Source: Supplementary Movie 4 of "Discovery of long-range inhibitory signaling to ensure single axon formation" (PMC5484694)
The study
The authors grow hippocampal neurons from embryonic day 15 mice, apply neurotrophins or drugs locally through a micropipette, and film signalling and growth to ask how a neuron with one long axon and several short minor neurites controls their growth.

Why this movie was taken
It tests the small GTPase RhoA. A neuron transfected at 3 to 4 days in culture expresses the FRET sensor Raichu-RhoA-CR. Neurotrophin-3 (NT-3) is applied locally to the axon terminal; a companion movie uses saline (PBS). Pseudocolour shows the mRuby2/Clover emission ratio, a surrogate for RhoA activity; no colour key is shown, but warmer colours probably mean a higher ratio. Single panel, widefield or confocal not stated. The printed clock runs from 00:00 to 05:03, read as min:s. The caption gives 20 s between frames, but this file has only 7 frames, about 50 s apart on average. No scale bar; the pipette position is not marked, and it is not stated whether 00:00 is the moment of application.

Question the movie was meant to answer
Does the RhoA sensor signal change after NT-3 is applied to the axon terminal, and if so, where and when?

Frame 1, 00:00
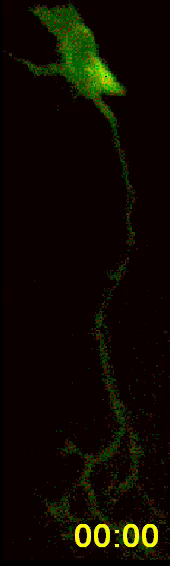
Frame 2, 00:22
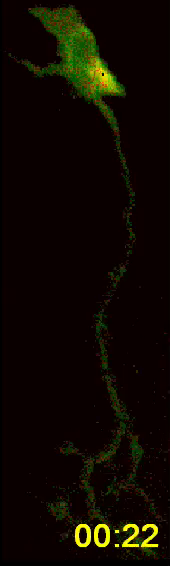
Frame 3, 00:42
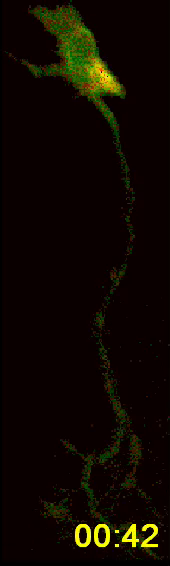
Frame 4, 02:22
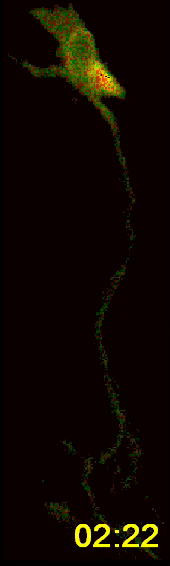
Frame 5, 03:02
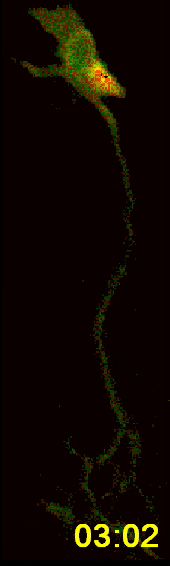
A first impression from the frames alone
RhoA activity rises across the cell body within tens of seconds and holds a plateau, although NT-3 is applied at the far axon terminal. Seen: the RhoA sensor ratio climbs through the soma by clock 00:22, more clearly by 00:42 and again by 02:22, then stays raised to 05:03 without returning to its starting level. The terminal shows no resolvable change. Established: RhoA sensor FRET rises when GEF loading exceeds GAP hydrolysis, and motor-driven endosomes would normally need minutes to cover a long axon. Inference: the soma probably receives a fast messenger, such as calcium, and converts brief or repeated input into a sustained GEF-dominated state. The companion saline soma shows no such climb, but each condition is one cell, the application time is unstated and no earlier baseline is shown.

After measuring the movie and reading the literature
Cell-body RhoA rise after NT-3: the paper's result
In the one filmed neuron given the growth factor NT-3 at its axon tip, the colour signal of a RhoA sensor rises in the cell body within tens of seconds and stays raised for five minutes, as the source paper itself reports, plots and explains.

What cannot be tested comes first. There is one NT-3 cell and one saline cell, no frame before 0:00, no marked application time and no second NT-3 RhoA movie. The movie shows where and when a sensor colour changes; it does not test why.

The soma rise is real in 1 of 1 NT-3 cells and absent in 1 of 1 saline cells. Median hue falls from 99.7 to 86.0 degrees by 22 s and 55.9 by 2:22, then stays near 54 to 5:03. Of 36 soma blocks, 32 are above their starting value at 22 s and all 36 at 2:22. Dim soma pixels rise as well as bright ones, and the cell hardly moves.

Some measurements complicate the description. Twelve of 36 blocks fall back noticeably after 2:22, so the plateau describes the average. Part of the axon shaft also rises. The terminal changes by about 0.05 in red fraction; a soma-sized shift would have added 0.175, and the saline distal axon fluctuates by about 0.06. The terminal therefore lacks a response like that of the soma, but a small one cannot be excluded. One dim saline branch drifts downwards.

The first reader's mechanism is the one the authors tested, in other cells. The averaged soma signal reaches about 1.4-fold and holds for 15 min. It is reduced by calcium and CaM-kinase pathway inhibitors and lost with GEF-H1 knockdown. Phosphorylated GEF-H1 rises in the cell body and not significantly elsewhere. Ionomycin applied to the axon retracts minor neurites, which favours relay along the axon, although RhoA was not the readout. In one calcium movie soma and distal axon brighten in the same 2 s frame: fast enough, but no travelling wave is resolved. Because the inhibitors used with the sensor were in the medium, NT-3 spreading to the soma remains the main rival. What sustains the plateau is untested; a review points to Rho-kinase acting on p190RhoGAP.

The source paper reports this finding fully: in the text, in Fig. 3a with this same neuron, in Fig. 3b, and in Supplementary Fig. 3 for terminal and minor neurite. A fibroblast study finds calcium-driven RhoA sensor activation that stays above baseline. All that is left is that the rise begins earlier than the text's 'approximately 3 min', which Fig. 3b already plots. It is a sound observation, already published by its authors.

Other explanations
(a) NT-3 spreading to the soma and acting there. For: would give soma and minor-neurite rises; bath drugs and GEF-H1 loss do not discriminate. Against: local application, and axonal ionomycin alone retracts minor neurites. About 0.10. (b) A spontaneous rise already under way at 0:00. For: no baseline, and the rise is present by 0:22. Against: the PBS mean is flat (Fig. 3b). About 0.06 for this cell. (c) Unequal bleaching, focus or lamp drift. For: one dim PBS branch drifts, in the opposite direction. Against: flat PBS soma, plateau, stable area. About 0.03. (d) Display scaling or saturation. For: a few dark pixels. Against: dim soma pixels rise as much. About 0.01. The PBS soma lies inside one green colour step (inference), so it would hide changes of a few per cent, not one of this size.

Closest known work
PMC5484694 (source; opened): the same cell, result and mechanism; nothing substantial is left as new. PMC6491837 (2019 review; opened): restates NT-3, calcium waves, CaMKI, GEF-H1 and RhoA in the cell body, and says Rho-kinase maintains RhoA activation through p190RhoGAP; no new test of it in these neurons seen in the passages read. PMC11548655 (opened): ionomycin raises a RhoA FRET sensor in fibroblasts, peaking at 4 min, dipping, then rising again without returning to baseline; same calcium-to-RhoA logic, but different cell, stimulus and no distance.

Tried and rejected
Drift or area change (stable); threshold and dim-pixel bias; saturation (few pixels); general bleaching (PBS soma flat). First terminal measurement included clock digits, discarded and redone. My earlier statement that the terminal was only weakly tested is withdrawn: the injection test would detect a soma-sized rise. A background-noise control patch had too few lit pixels to use. No soma-axon calcium delay at 2 s in Movie 2; Movie 1 has a drifting background and is uninformative for lag. Three searches.

